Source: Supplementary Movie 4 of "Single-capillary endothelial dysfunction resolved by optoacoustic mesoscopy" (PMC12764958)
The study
The authors use raster-scan optoacoustic mesoscopy (RSOM; 532 nm laser pulses in, ultrasound out, no contrast agent) to image small blood vessels in living human skin, and test how they respond when arm blood flow is blocked and released by a cuff, including in smokers and people with cardiovascular disease.

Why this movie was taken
It accompanies a pilot 3D series on the forearm of one healthy volunteer (female, 29 years) during a 10 min test: 2 min baseline, 5 min upper-arm cuff inflated, 3 min cuff deflated. Ten 3D scans were taken, one per minute. The view appears to be the dermis seen face-on (coronal maximum intensity projection), in a single panel; this is inferred from the frames, as the caption gives no details. Red: larger structures (10–40 MHz); green: smaller structures (40–120 MHz). Scanned area 4 × 2 mm. No clock or scale bar is visible in the frames supplied; the file has more frames than scans, so how frames map to minutes is unsure.

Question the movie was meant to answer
Does the appearance of the skin vessels change during the cuff test, and if so, which vessels, when and how?

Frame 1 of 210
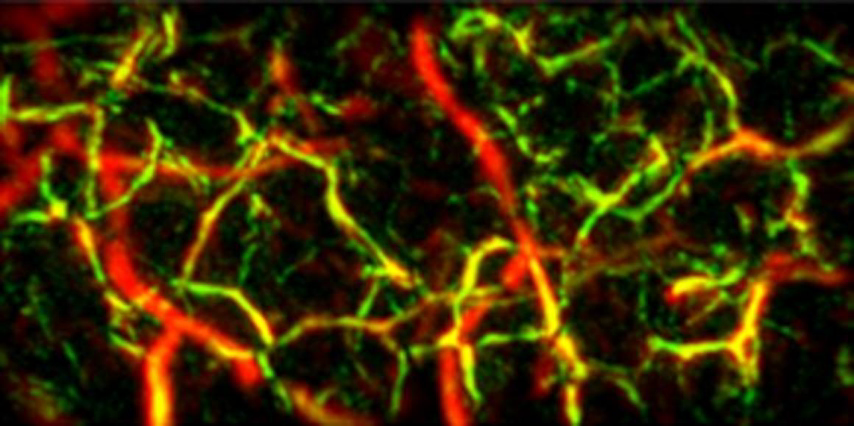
The dermal microcirculation of the forearm is filled with blood, and haemoglobin in its red cells absorbs the 532 nm pulses and provides the contrast. Because oxygenated and deoxygenated haemoglobin absorb almost equally near this wavelength, the signal mainly reports how much blood a vessel holds, not its oxygenation or flow.

Broad trunks, roughly 100 µm across and dominated by the low-frequency band, branch or cross beneath a finer, partly polygonal mesh rich in high frequencies. The trunks are probably deeper collecting venules or arterioles, and the mesh part of the superficial plexus; shape alone cannot separate arteries from veins, and in projection a crossing need not be a junction. Normally, arteriolar smooth muscle sets inflow, capillaries exchange oxygen and heat, and compliant venules hold much of the blood.

The cuff will probe this control. Blocked inflow should leave tissue short of oxygen and let resistance vessels relax; on release, reactive hyperaemia normally follows, supported by endothelial, sensory-nerve and myogenic mechanisms.

This first frame is presumably baseline: trunks are continuous and many fine branches are visible. Gaps along the finest segments may reflect sparse red cells or vessels dipping steeply, which this detection captures poorly, so they do not prove closure.

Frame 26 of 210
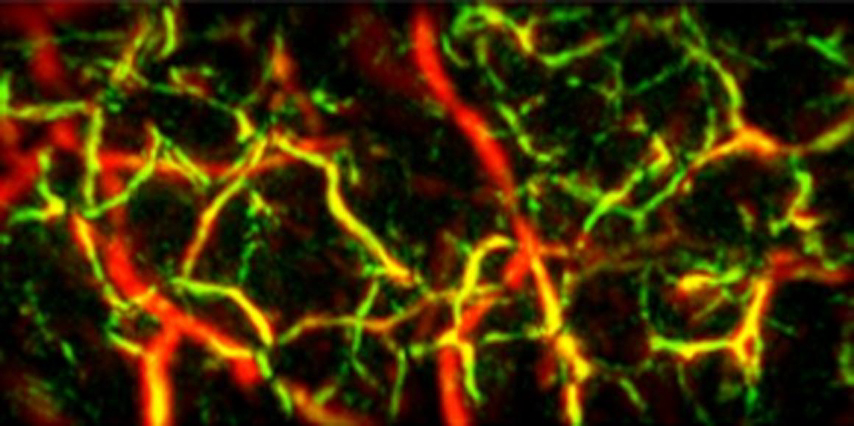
The resting dermal network keeps its layout and gains a little blood signal: the deep trunks hold their course and roughly their calibre, the superficial mesh keeps its pattern, and average signal rises by about 8%, with no sign of emptying. The movie blends one scan smoothly into the next, and this frame almost completes the step from the first scan to the second. If the ten scans follow the protocol, both are baseline, so resting arteriolar tone is probably keeping blood volume nearly stable.

Individual small vessels drift in opposite directions. The oblique vessel left of the long central trunk gains signal and looks more evenly filled, as does a fine branch overlying the transverse trunk, while some thin segments right of the central trunk become fainter or more broken. Such patchy redistribution could reflect vasomotion, the spontaneous cycling of arteriolar tone, or uneven red-cell passage through capillaries. Slight skin movement between scans could mimic it, and the blended pace is not physiological timing. A cuff response must exceed this variation.

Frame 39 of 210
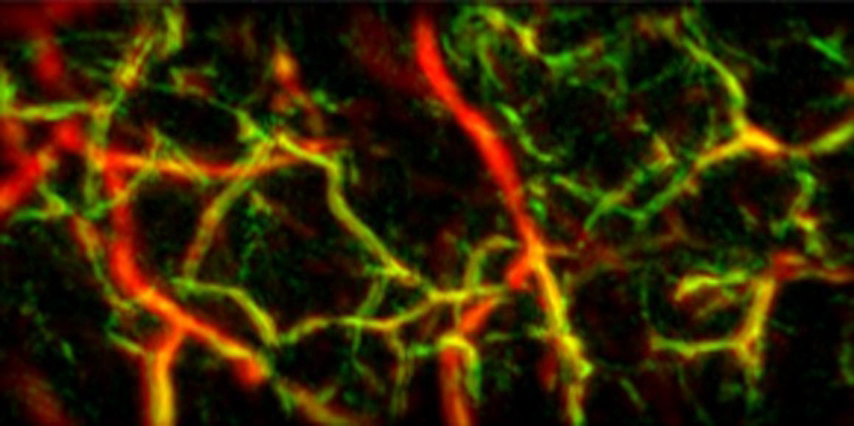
The small superficial vessels appear to lose signal while the deep trunks keep theirs, but this frame cannot date the loss: it is about an equal mix of the second scan, the last expected at baseline, and the third, the first expected under the cuff. The oblique vessel left of the central trunk, the neighbouring mesh and the small arch beside that trunk dim, so the oblique vessel's earlier gain is reversing. Several of these vessels also broaden or split into paired outlines, because the skin moved sideways by roughly 35 µm between the two scans; that dilutes thin vessels far more than broad trunks.

Not everything fades: the left trunk becomes more continuous up toward the transverse trunk, and the fine link reaching the central trunk fills in. Local redistribution of blood therefore remains possible. An occlusion response cannot be judged until the third scan stands alone.

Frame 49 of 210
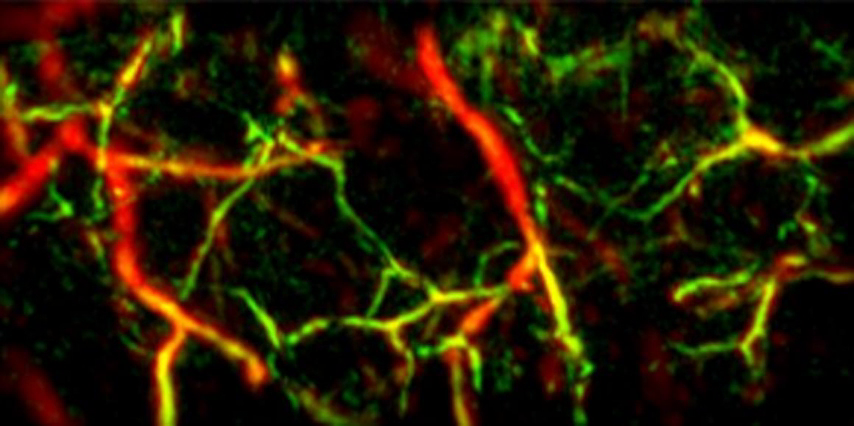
The superficial small vessels now hold less detectable blood, while most deep trunks stay filled. As the doubled outlines resolve, the oblique vessel left of the central trunk remains as a thin, weaker line, the small vessel beside the left trunk breaks into fragments, the arching branch to that trunk's right loses its near end, and the mesh right of the central trunk thins. The loss outlasts the blending, so dilution alone does not explain it. The paper's side view of the same scans agrees: signal just beneath the epidermis falls to about 40% of baseline and deeper signal to about three-quarters, while the epidermal band is steady, which argues against a general loss of sensitivity.

This is the third scan, the first expected under the cuff. Falling arterial pressure probably lets small vessels narrow passively and drain toward larger ones. The loss is uneven across the field: the upper third keeps about four-fifths of its signal and the lower half only about half. If rows are recorded from the upper edge, those rows may have been imaged before draining had gone far. Skin shift may still exaggerate the loss of the thinnest vessels, and the smeared mesh at the upper right suggests movement.

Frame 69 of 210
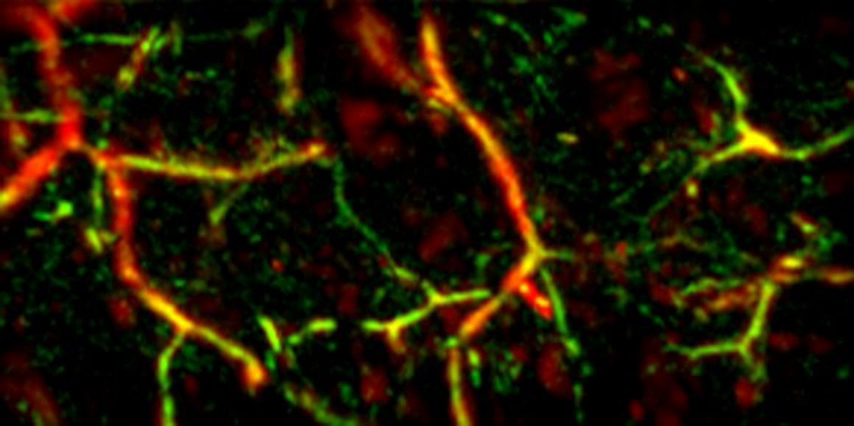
The dermal network is now losing blood across vessel sizes, as expected if the cuff has cut arterial inflow. The oblique vessel left of the central trunk shrinks to a stub at the transverse trunk, the mesh to the right breaks into specks, and the fine link toward the central trunk opens a gap. Total signal has fallen to about half of baseline. Because the loss deepens from an already thinned state, occlusion becomes more likely than a passing scan shift.

The central trunk narrows too, and its spectrum moves toward the high-frequency band, as a thinner absorber would produce; larger vessels are therefore not all spared. Falling transmural pressure probably lets walls recoil while blood drains onward.

The upper left trunk and a tributary meeting the central trunk become clearer instead. Individual veins may be receiving drained blood, but a net shift into the deeper part of the imaged dermis is unlikely, because the paper's side view of these scans loses signal at every dermal depth. Less light absorption above, display scaling or tilt could also reveal them. This is the fourth scan, in the second minute expected under the cuff.

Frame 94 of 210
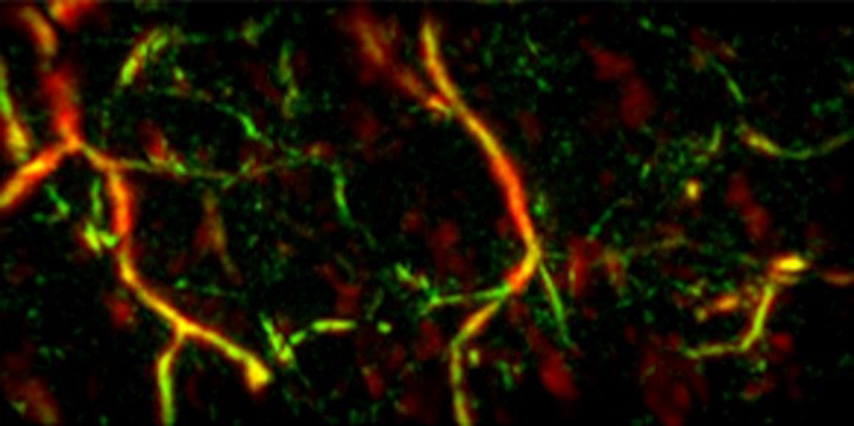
The ischaemic dermis keeps losing blood, now from mid-sized vessels as well as the fine mesh. The transverse trunk fades to a faint, beaded line, the star-shaped junction right of the central trunk loses its bright hub and leaves a short arc, and the short low-frequency branch beside the central trunk's lower fork vanishes. The fine link to that trunk thins and loses its far end. The image has just passed the fifth scan, in the third minute expected under the cuff.

The loss is selective: the central trunk and the left trunk's lower fork stay continuous. With inflow stopped, pressures should even out and blood drain from arterial to venous vessels, so the survivors may be venules and the fading ones feeding arterioles, though nothing here identifies either.

The upper left trunk now breaks up and the tributary fades, so their earlier clarity was not lasting storage of drained blood. A vessel at the left edge and a few fine segments brighten, so local refilling or a slight scan shift still contributes.

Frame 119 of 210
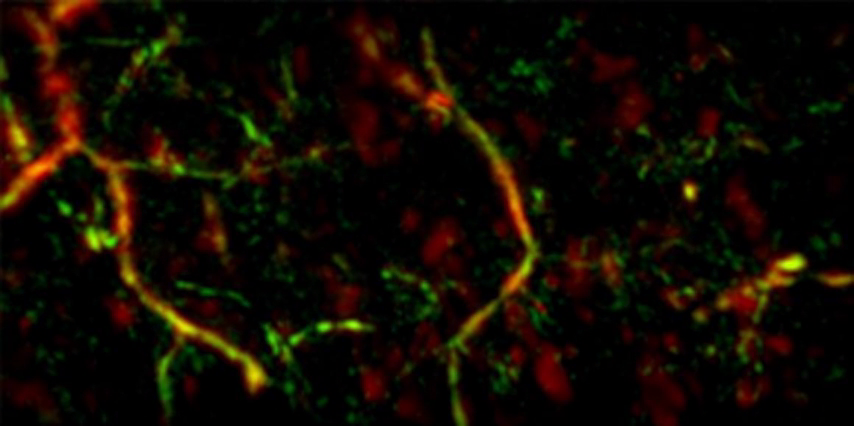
The ischaemic dermis keeps losing blood, and even the central trunk, the most robust vessel so far, now narrows and dims along its length, most clearly in its upper half. Its side branches go first: the fine link and the thin branch descending from its bend fade to nothing while the trunk is still well filled. On the right, the arc and the lower limb of the angled vessel also disappear. On an even mapping this is about the fourth minute of cuff inflation. Small vessels probably empty first, with continued elastic recoil or constriction then shrinking the trunk.

Size alone does not decide the outcome. The left trunk and several fine segments near it persist, and the transverse trunk scarcely changes. Unequal drainage could explain this, but so could tilt or weaker detection toward the centre and right. The left trunk's lower fork, which I called spared, now loses much of its downward limb. There is still no sign of refilling.

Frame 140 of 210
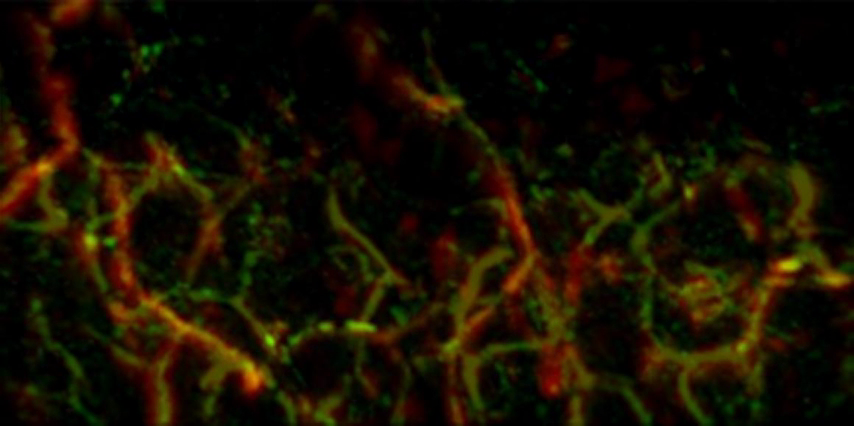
The ischaemic dermis is abruptly refilling, probably as reactive hyperaemia after cuff release. Until shortly before this, small vessels and the central trunk keep fading, and total signal reaches its lowest point, about one-sixth of baseline, although some of that last uniform dimming may come from display scaling. A polygonal network then appears across the middle and lower field, faint at first and soon well defined. Vessels strong in both bands, some nearly as wide as the trunks, now join around the central trunk and form rings to its right. With oxygen scarce and metabolites accumulating, resistance vessels have probably relaxed, so returning pressure could distend the plexus and the venules it feeds.

The network brightens everywhere together because this frame is about one-third of the way from the seventh scan to the eighth, so it shows neither filling direction nor speed. In the protocol these are the last scan under the cuff and the first after release, which is just where refilling should begin. Congestion under an incomplete cuff fits poorly with the preceding emptying.

The upper third stays sparse and the central trunk's upper half narrows further, so refilling is uneven or the skin has tilted. Doubling beside the trunks suggests movement of a few tens of micrometres, too little for a wholly different field.

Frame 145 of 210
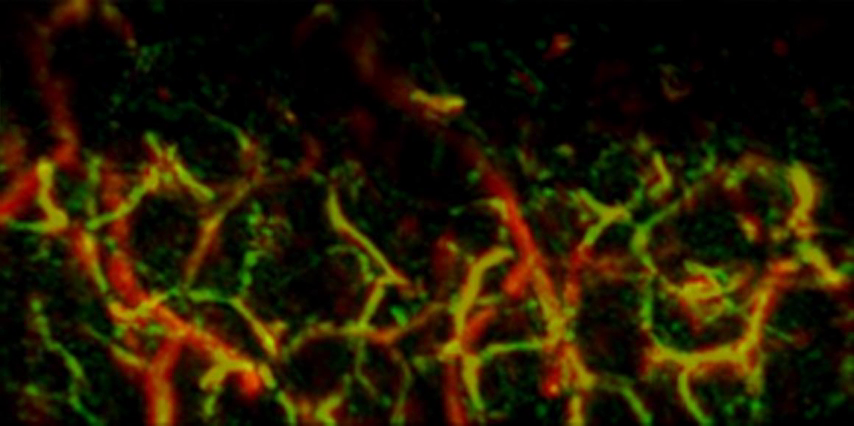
The dermal plexus looks strongly refilled, and blood now seems to distend the lower central trunk as well as the small vessels. The polygons on both sides gain signal in both bands and their walls become more continuous, while the chain of bright beads between the left and central trunks gives way to a smoother arch. The lower central trunk broadens and its spectrum moves back toward the low-frequency band, reversing the shift seen as it emptied. That fits a wider blood column, as expected if relaxed arterioles pass pressure on to compliant venules.

The upper field does not share in this and stays at its ischaemic level overall. The thin upper part of the central trunk fades, leaving its deeper tributary and a short bright segment near their junction, and fine vessels at the upper left dim. This need not mean that hyperaemia drains neighbouring vessels: rows recorded before blood returned would still show continued emptying. Skin tilt could also contribute. These simultaneous gains and losses are one scan replacing another, about two-thirds complete, not the pace of filling.

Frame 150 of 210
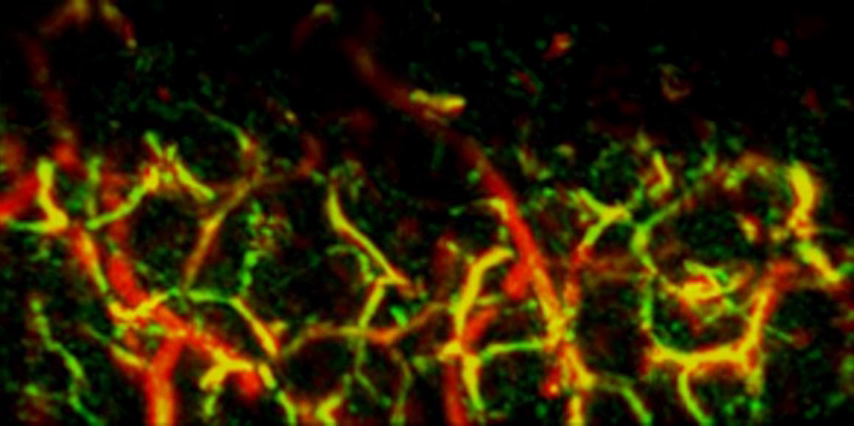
The refilled state persists without any further vascular change. Vessels of the lower two-thirds gain signal together in both bands while their layout and widths hold, as the eighth scan, the first expected after release, takes over from the blend. The lower central trunk therefore brightens without widening further.

The cleaner image sharpens the puzzle of uneven refilling. Filled polygons stop along a nearly straight line parallel to the long side of the field, about 0.75 mm from its upper edge. Above it the left trunk thins and breaks, the central trunk is faint, and signal stays at the ischaemic level; below it refilling is nearly complete within about 0.2 mm. A vascular territory would rarely end so straight. Raster scanning records rows in sequence, so blood probably returned mid-scan, leaving earlier rows ischaemic and later rows hyperaemic. The milder loss in upper rows at cuff onset fits the same row order. A published 4 × 2 mm protocol takes about 45 s per scan [PMC11624498]; at that rate blood returned about 17 s into this scan and the boundary rows filled within a few seconds. Tilt remains possible; refilling of the upper vessels in the next scan would favour a mid-scan return.

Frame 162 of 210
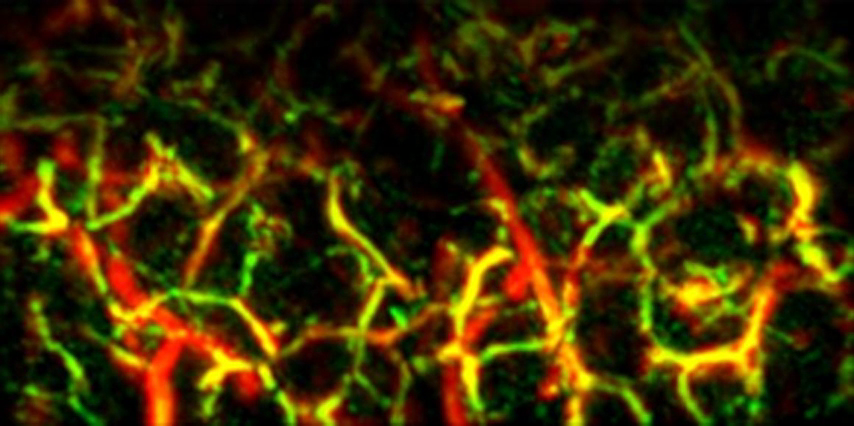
The upper dermis is now refilling too, so the hyperaemia probably involves the whole field. Above the straight boundary, pale thin vessels carrying both bands appear from nothing and strengthen steadily. They include curved limbs at the upper right, one rising from a stub above the rings, and a fine mesh at the upper left. This is what I predicted if rows recorded before blood returned were still ischaemic, and it weakens simple tilt. Reopened arterioles would now be perfusing this plexus as well.

The image is about one-third of the way from the eighth scan to the ninth, so the steady strengthening is blending and the delay between regions cannot be timed from it. The lower polygons are blending too but barely change, because the two scans are much alike there. The lower plexus therefore seems to hold its high filling from one scan to the next, while the upper plexus catches up.

The limb appearing at the top is the central trunk's own upper part, which had emptied and is now returning along its old course. The vessel dimming beside it is the deeper tributary, perhaps hidden as blood returns above it, and the bright segment near their junction weakens. Local skin shift remains possible.

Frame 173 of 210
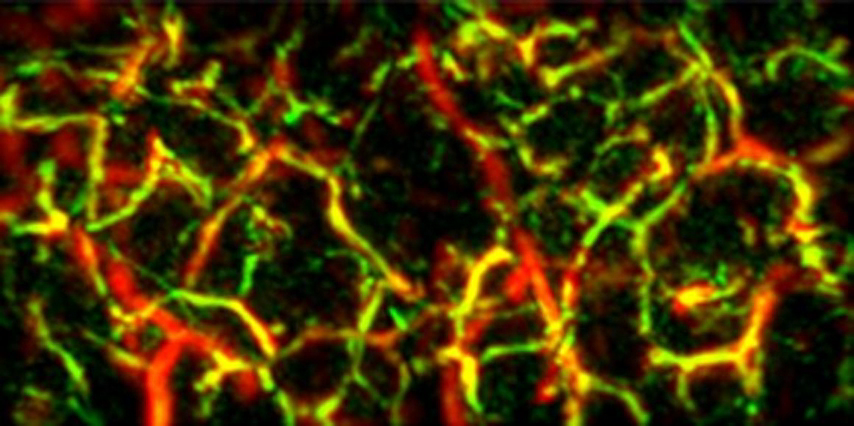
The hyperaemic refilling now spans the whole dermal field, and nearly undiluted this ninth scan exceeds baseline: signal is about 20% above it in the upper third and 8% above it in the lower half. The thin upper limbs strengthen in both bands and join vessels below, so the former straight boundary almost disappears: the left polygon closes across its top, and a broad vessel with strong low-frequency signal caps the right-hand ring. This strengthens the view that blood returned within the previous scan, with relaxed arterioles probably supplying both regions.

The excess is superficial. In the paper's side view of this scan the layer just beneath the epidermis reaches about 125% of baseline, while deeper signal is still only about 70%, perhaps because a full superficial plexus absorbs light meant for deeper vessels.

The upper central trunk refills as a broad, low-frequency vessel close to its baseline course, so it had emptied during ischaemia and not merely moved; its old bright segment fades. A small sideways step where it meets the lower trunk suggests slight skin movement. The lower network largely holds, but the left-edge vessel weakens and the vessel inside the right-hand ring shrinks. With so few changes, this is not yet evidence that hyperaemia is waning.

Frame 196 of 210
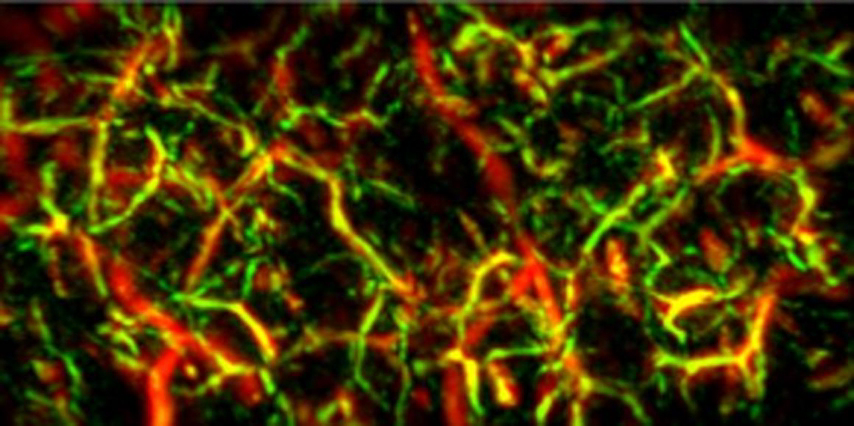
The dermis stays well filled, so the hyperaemic state largely persists, but its blood is distributed less evenly and the response may be starting to wane. This is the tenth and last scan, in the third minute expected after release. The central and left trunks and the main polygons keep their layout, while many polygon walls narrow or break up; the left wall of the right-hand ring fades and a thin, kinked segment takes its place. Face-on signal falls by only a few percent, but in the paper's side view the superficial layer drops from about 125% of baseline to about 100%. The study's line-scan movie with labelled cuff phases also peaks about two minutes after release and then declines. Recovering arteriolar tone, as oxygen returns and metabolites wash out, could reduce plexus filling this way.

Simple waning does not explain the gains. The vessel inside the right-hand ring extends into a branched shape, so its earlier shrinkage was not lasting drainage. Short, isolated segments, several at the lower right sharing an oblique slant, also appear inside formerly empty polygons. Those could be newly filled vessels, but motion during the scan could also produce such fragments and break up the polygon walls. Any decline is therefore tentative, and the network has clearly not returned to its ischaemic emptiness.

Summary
Dermal arterioles set inflow to a fine superficial plexus, which drains into compliant venules. Haemoglobin absorption reports the blood each vessel holds, not its flow or oxygenation. The movie blends ten scans, about 21 frames apart; minutes below assume these are the protocol's one scan per minute.

At baseline (scans 1–2, to about frame 27) the network was filled, with small fluctuations. In scan 3 (frame 49, first minute of cuff inflation) the fine mesh thinned and total signal fell to about two-thirds. Loss continued through scan 7 (about frame 132, fifth cuff minute), when about one-sixth remained and the central trunk had narrowed. Blocked inflow probably let pressure fall, vessels recoil and blood drain into larger vessels. In scan 8 (frames 140–150 blend into it), the first after release, the lower dermis refilled. By scan 9 (frame 173) the upper dermis had followed and total signal was about 9% above baseline, consistent with reactive hyperaemia. The paper's side view of the same scans shows the superficial plexus emptying first, then reaching about 125% of baseline, while deeper signal recovered to only about 70%, perhaps because superficial blood absorbs light. The vessels largely returned to their original layout, so the plexus had emptied reversibly. At frame 196 it was still well filled, with tentative waning.

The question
The movie largely answers this. Appearance clearly changes: frame 1 is filled, frame 119 sparse, frame 150 refilled below and frame 196 refilled throughout. Small superficial vessels respond most, losing detectable blood first and then exceeding baseline. Larger vessels respond less and later: the central trunk narrows and shifts toward high frequencies, then widens again, while the left trunk persists longest. Unequal loss among vessels of similar size shows that calibre is not the only factor. Timing is resolved to about a minute: loss begins in the first scan expected under the cuff and refilling in the first expected after release. No cuff marker is visible, and timing within a scan is inferred. The steady epidermal band in the side view argues against a general loss of sensitivity. Skin movement, one volunteer and unidentified vessel types limit the conclusion; arteriolar relaxation is inferred, not seen.

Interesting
1. A straight boundary divides filled from empty dermis at frame 150 and nearly disappears by frame 173. Blood returning during a raster scan could explain it, in which case row order times the onset of hyperaemia, about 17 s into a 45 s scan [scan time from PMC11624498]. I am fairly confident, because upper rows also lost less signal at cuff onset. Compare row times with cuff pressure, and repeat with the scan direction reversed.

2. Some trunks stay filled during ischaemia while neighbours, including the transverse trunk, fade (frames 94–119). Survivors might be venules holding drained blood and the fading vessels arterioles. Confidence is low. Multi-wavelength oxygenation imaging could separate them, and a low-pressure cuff that blocks only venous outflow should distend the venules.

3. After refilling, short fine segments occupy spaces that were emptier at baseline (frame 196 versus frame 1). Hyperaemia might be perfusing previously unfilled capillaries. Confidence is low, since motion during the scan could also produce them. Motion-corrected repeat scans, a no-cuff control and capillaroscopy of the same site would test this.

